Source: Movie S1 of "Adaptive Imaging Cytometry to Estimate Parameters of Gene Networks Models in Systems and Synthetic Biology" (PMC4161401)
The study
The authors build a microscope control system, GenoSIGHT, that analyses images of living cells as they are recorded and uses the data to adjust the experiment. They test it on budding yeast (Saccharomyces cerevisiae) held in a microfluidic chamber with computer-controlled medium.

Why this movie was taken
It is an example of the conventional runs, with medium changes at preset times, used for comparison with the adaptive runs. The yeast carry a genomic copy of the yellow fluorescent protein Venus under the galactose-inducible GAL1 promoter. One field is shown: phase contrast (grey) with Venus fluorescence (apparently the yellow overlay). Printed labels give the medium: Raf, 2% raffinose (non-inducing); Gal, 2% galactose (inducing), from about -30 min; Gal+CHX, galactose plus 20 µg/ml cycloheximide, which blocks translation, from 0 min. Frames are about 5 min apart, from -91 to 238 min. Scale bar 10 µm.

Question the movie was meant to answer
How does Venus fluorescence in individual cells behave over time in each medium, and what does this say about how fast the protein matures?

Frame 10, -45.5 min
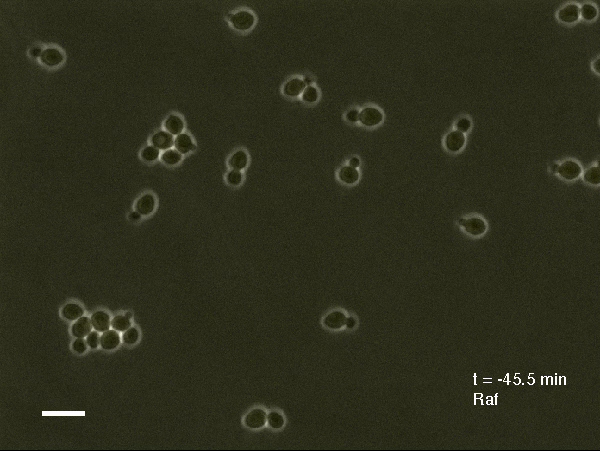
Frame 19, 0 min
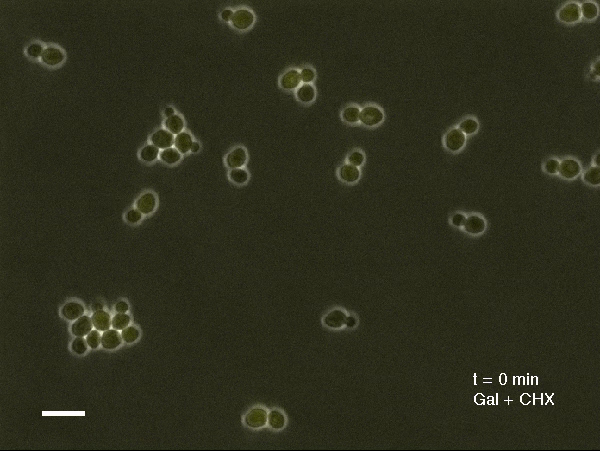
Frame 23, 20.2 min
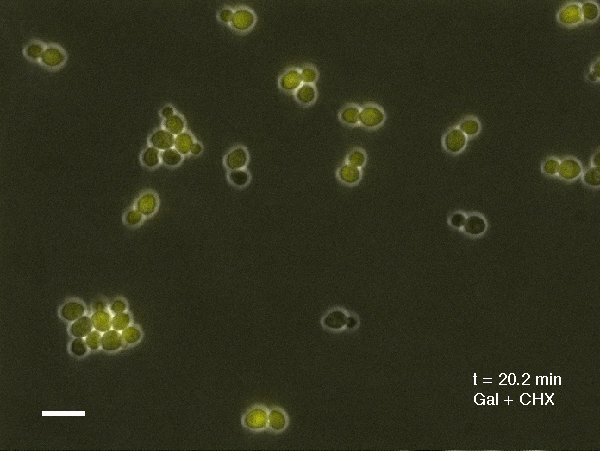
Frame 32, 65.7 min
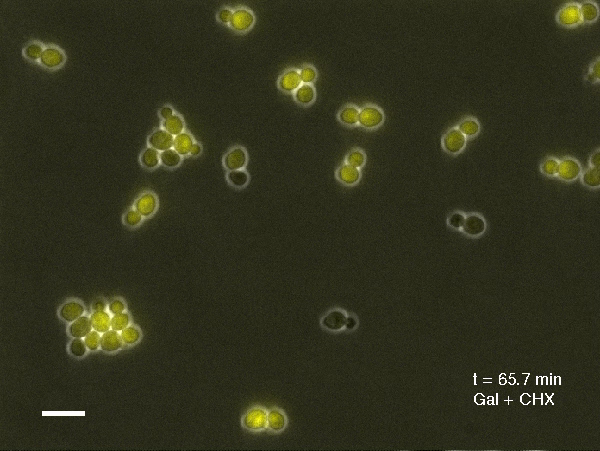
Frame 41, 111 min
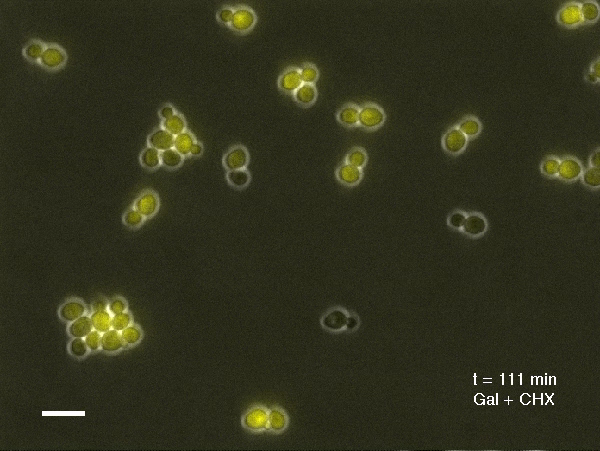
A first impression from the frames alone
The fraction of Venus already mature at the block suggests a production window of only about ten minutes. By display estimate, typical cells at 0 min show about a sixth of their plateau, and the rise under cycloheximide has a half-time near 17 min. If maturation is first order and synthesis was constant and stopped sharply at 0 min, these two figures imply that synthesis began only about 9 min earlier, or about 13 min if it ramped up linearly. Effective translation would then start 15-20 min after galactose. Faint signal from about -10 min fits this only narrowly, so synthesis may have started earlier or continued briefly past 0 min. With so short a window, a few minutes' difference in promoter onset would produce large differences in plateau, and a nearly dark cell could simply be late. The ratio of signal at 0 min to plateau could therefore act as an onset clock for each cell, independent of plateau height.

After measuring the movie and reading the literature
Dimmer separated yeast cells started no later
In one field of yeast switched to galactose, the yellow protein came from a burst of production lasting roughly 5 to 20 minutes, depending on the model, and in the 10 well-separated, clearly induced cells or mother-bud pairs the dimmer ones did not start detectably later than the brighter ones, although crowded cells showed a partial trend that way.

When yeast growing on raffinose meet galactose, they switch on GAL1. Here it drives Venus, which must mature before it glows; cycloheximide stops synthesis 30 min later. The fraction already glowing at the block says how recently the protein was made. The first reader inferred a window of about ten minutes and proposed that dim cells could be late ones, so the fraction would be an onset clock.

The measurement is broadly there. In 34 of 39 discs that induced, the fraction at 0 min is 0.12-0.13, below one sixth, and the half-time 17.6 min. A brightness step near 50 min and mild display gamma leave it between 0.12 and 0.19. The movie curve otherwise tracks the paper's Fig 4E.

A short window is supported, but its length depends on the model: 5-8 min if synthesis stops sharply at 0 min, which underpredicts the signal at -5 min, or 16-20 min if it may run a few minutes past the label. Two-step maturation fits as well, so late synthesis is not shown.

The onset explanation of dim cells is not supported where it can be measured best. In 18 separated discs, dim and bright halves follow the same normalised curve. Averaged into 10 units, the ratio-plateau slope is -0.01 (CI -0.20 to 0.20), while onset variation alone would give about 1.1. Fitted onsets spread by only 1-1.4 min. Against this, 16 clumped discs show a partial trend (slope 0.34), which survives removing the two latest cells; it may be real lateness or crowding error. The split was made after seeing the pooled trend (rho 0.42). What sets the plateau is untested: production rate is likely, but buds are often dimmer than their own mothers, so thickness matters too.

Of three near-dark units, two brighten slowly through four hours of cycloheximide while empty controls stay flat; the third stays dark. A merely late cell should level off within an hour. The cause of the slow rise is open.

The paper plots the traces but removes the 0 min value in Fig 4E, and the black mean in Fig 4C seems displaced. Text, Figs 3, 5, S1 and Table S1 do not discuss onset or window. Movie S2 cannot replicate this. Quick, fairly uniform induction after raffinose is known (PMC5293160), as is onset-dependent output at yeast pSTL1 (PMC4844680). What is left is modest: one field, ten units, display data. The decisive test is the raw 470-cell set, isolated cells only, with several cycloheximide delays.

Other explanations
(a) Onset differences are the main cause of plateau differences (the reader's onset clock): predicts slope about 1.1; excluded as main cause in the separated units (upper CI 0.20). About 5%. It also fails as the main cause in clumps (slope 0.34, upper CI 0.77), but not as a contributor there.
(b) Onset contributes in clumps: for. k4, l2 and c2 have 0 min ratios of 0.03-0.08 and fitted onsets of -1 to -5 min, and the trend survives removing k4 and l2. Against: glow, phase halo and cell movement are worst there, and the dimmest cells carry the most baseline error. About 45% real.
(c) Near-dark cells are simply late: 3 units (pair h, pair n, cell i2). h1 and i2 (2 of 3) rise slowly through 4 h of CHX (h1: -0.9, 4.3, 9.5, 12.4; i2: 0.9, 3.8, 8.6, 10.6); n1 (1 of 3) stays flat; 7 empty control discs stay within about 2.5 units. A late start then blocked should plateau with a ~17 min half-time. Slow residual synthesis or rising autofluorescence is unresolved; n1 says nothing about onset. About 10% for simple lateness.
(d) Display scaling makes the ratio: strong gamma fits badly, mild gamma does not.
(e) Two-step maturation instead of synthesis past 0 min: about 40%, not separable at 5 min sampling.
(f) Cell thickness rather than production rate sets plateau: not tested; bud/mother ratios suggest some part.

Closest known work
Nearest: PMC4844680 (opened, passages): yeast pSTL1 synthesis reporters that avoid FP maturation; cells activating earlier make more protein, and Venus is shown to lag. Same question (onset against output); differs in promoter and method, and it finds an onset effect. PMC5293160 (opened, passages): after raffinose or glycerol GAL induction is quick and fairly uniform; after long glucose slow and variable. Same expectation; differs by 20-min frames, tagged Gal3p/Gal1p, and no translation block. PMC7665215 (opened, passages): rebuilds expression dynamics from FP traces with a cycloheximide-calibrated maturation model; same mathematical idea, fly embryos. PMC5802385 (opened, passages): cycloheximide with bleach recovery for FP maturation in yeast. PMC4511807 (search result only): GAL activation timing under glucose depletion. Gordon et al., the cited protocol, was not found and not read. Left as new: at 5 min frames, in 10 separated units of one field, GAL1 plateau height does not follow onset.

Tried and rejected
Strong gamma or a one-frame shift as source of the ratio. A sharp stop at 0 min underpredicts the -5 min signal, though two-step maturation rescues it. Results against my reading: pooled rho 0.42 (p 0.014); clump slope 0.34, still 0.24 without k4 and l2; clump slope 0.51 with plateau frames 45-60. The separated/clumped split was made after the pooled result, so it is exploratory; permutation p 0.036 for the difference is not corrected for that. Separated slope is stable to plateau choice (-0.03 to 0.00), to averaging mother and bud, and to adding triplet c (0.06). Movie S2 as replicate: unsuitable. Searches for PP7 timing of GAL1 onset and two-step maturation gave nothing directly usable.

